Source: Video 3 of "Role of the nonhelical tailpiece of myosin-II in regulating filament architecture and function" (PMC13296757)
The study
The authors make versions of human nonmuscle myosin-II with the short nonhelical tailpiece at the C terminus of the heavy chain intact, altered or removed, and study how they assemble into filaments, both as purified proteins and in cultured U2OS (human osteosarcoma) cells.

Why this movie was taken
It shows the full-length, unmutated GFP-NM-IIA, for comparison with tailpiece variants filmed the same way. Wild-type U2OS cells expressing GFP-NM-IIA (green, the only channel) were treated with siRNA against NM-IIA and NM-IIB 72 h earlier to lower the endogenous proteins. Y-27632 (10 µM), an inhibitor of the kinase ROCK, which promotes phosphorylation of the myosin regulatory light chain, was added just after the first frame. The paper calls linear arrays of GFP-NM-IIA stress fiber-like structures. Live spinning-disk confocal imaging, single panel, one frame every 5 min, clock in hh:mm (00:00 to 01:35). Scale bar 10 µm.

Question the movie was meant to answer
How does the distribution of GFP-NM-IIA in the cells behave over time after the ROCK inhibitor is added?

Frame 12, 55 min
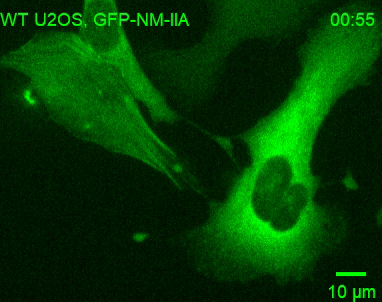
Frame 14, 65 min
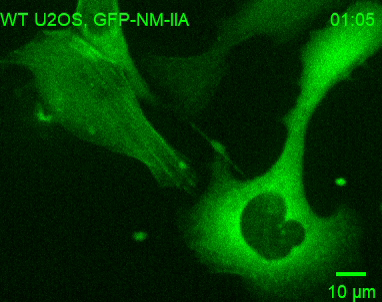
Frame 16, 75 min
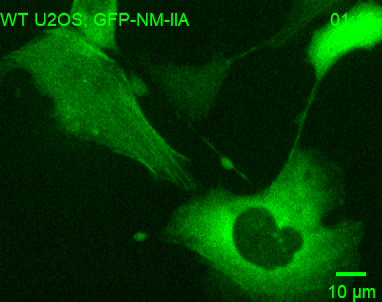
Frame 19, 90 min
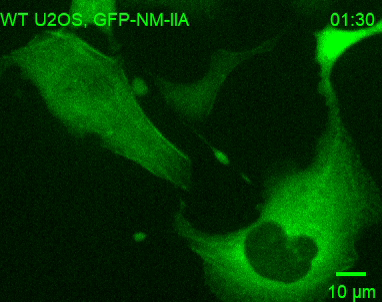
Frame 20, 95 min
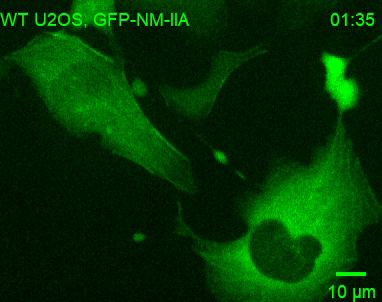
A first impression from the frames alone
Neck thins to a thread and then refills, with no resolvable myosin array. Seen: the neck narrows to roughly 1 µm by 75 min. A lamella from the nuclear half then climbs it, and by 90 min it is several micrometers wide again. The thinning resembles a cell tearing apart or a cytokinesis-like bridge, yet no GFP-NM-IIA ring or cable is visible, and it reverses. Inference: drainage into two adhering ends, with membrane tension, may be enough to thin the neck, and the tether may then guide a new lamella. Sparse myosin or remaining endogenous NM-II cannot be excluded.

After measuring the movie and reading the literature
Thinned cell neck respreads and regains faint fibres
In two of two tracked cells given a drug that relaxes the cell's motor machinery, a stretched neck thinned to a narrow strand and a sheet later spread back along it, in which faint lines of the motor protein returned; in one of them the neck was still a thread at one end when the film stopped, and the cause was not tested.

First, what speaks against the finding as written. The tests its mechanism needs (blebbistatin, Arp2/3 inhibition, laser cutting, actin, membrane and volume markers, a no-drug movie) cannot be run here. The neck is not steadily restored, and the sheet that refills it does contain faint lines of myosin.

The thinning is real. In Video 3 the narrowest width falls from 18 µm at 55 min to about 1.3 µm at 75 min, near the sampling limit. A lamella from the nuclear half then covers the lower thread, 13 µm wide at y=140 by 85 min. The constriction moves to the junction with the upper lobe, widens at 90 min, partly with bright lobe material, and is a 1.3-1.7 µm thread again at 95 min. The lobe shrinks to 189 µm2 with no visible nucleus.

No ring or distinct cable is seen while the neck closes, and its averaged profile is a smooth dome. Yet the line score there exceeds its noise null, and only a cable like the stronger initial stress fibres would stand out. Myosin-free closure is therefore not shown.

With a corrected null, the refilled sheet has no lines at 75 min, but has them from 80 to 95 min, and they are strongly aligned at 95 min. Stress fibres at 5 min pass the same test, and cytoplasm stays at or near its null.

A second full-length GFP-NM-IIA cell, in Video 1, thins at 55-60 min, widens by 70-80 min and shows lines at 75-80 min. So both tracked necks, 2 of 2 cells from 2 of 4 movies including the main one, share the sequence. Its widths are noisy, a small line excess occurs at 50-55 min, and fibres were present in its neck early in narrowing. Video 4 shows thinning to a beaded thread only; Video 2 shows none.

The best account is two adhering ends pulling a weakly contractile cell apart, followed by passive thinning and new protrusion. Traction, tension and guidance by the strand are inferred. Residual actomyosin is a live rival: knockdown is partial and filaments persist under the drug.

The paper does not describe this in the passages read. Its Fig. 9A crops around the nucleus, Fig. 9B plots fibre retention, and Fig. 10A shows tethers without drug. Necking by adhesion and protrusion is known (PMC3343096), as are long trailing extensions in NM-IIA-null U2OS cells (PMC8391736). What is left as new is small: respreading along the strand with returning faint arrays in two chosen cells.

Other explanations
1. Residual actomyosin helps close the neck (about 20%). For: partial knockdown, filaments persist with little phospho-RLC under the drug, fibres in the Video 1 neck at 20-30 min, line score above null at 60-65 min. Against: smooth dome across the Video 3 neck, no ring.
2. Cytokinesis bridge (under 3%). Against: one lobed interphase nucleus throughout, none seen in the other lobe at 95 min.
3. Two overlapping cells (about 5% for Video 3; higher for the faint Video 1 cell, whose nucleus is not seen). Against in Video 3: continuous signal from 40 to 65 min.
4. Focus or drift (about 2%). Against: stable background and neighbours.
5. Ordinary failed tail retraction: overlaps with the best explanation; undrugged U2OS cells also form long tethers.
6. For the lines: membrane folds or sheet edges rather than myosin arrays (about 30%). Against: they survive stronger erosion in Video 3 and are absent at 75 min in the same sheet; in Video 1 they are visible by eye at 75-80 min.

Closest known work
Nearest opened: PMC3343096 (passages): model compared with Dictyostelium; adhesion and protrusion split interphase cells without myosin II, with long thin shapes, Laplace-like pressure and a bridge-dwelling phase. Same: necking without myosin and a lingering bridge. Left as new: drug-treated human cells, a lamella respreading along the strand, and faint GFP-NM-IIA lines in it.
PMC8391736 (opened, passages): NM-IIA-null U2OS cells have several lamellipodia and long trailing extensions; no neck time course.
PMC4848558 (not opened, abstract): RhoA/RhoB loss impairs tail retraction.
PMC4766498 (not opened, abstract): Y-27632 pulses drive fibroblast edge protrusion and retraction.
PMC5662575 (not opened, abstract): protrusions are guided by substrate fibres under myosin inhibition; here the strand is the cell's own.

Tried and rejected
Steady reversal of the neck: rejected, thread again at 95 min. 'No array' in the refilled sheet: rejected. Absence of a cable in the neck as proof that myosin plays no part: rejected. First noise null discarded for all frames but 95 min because its sample included the bright lobe; the rerun gave no output and a faster one succeeded. First Video 1 width script failed because its background was taken on a bright cell; replaced in a check. Drainage by mass balance: not usable, lobe saturated and cut by the frame; the nuclear half's summed signal is flat. The statement that arrays rest on a single frame is withdrawn. Searches without a direct match: checks.

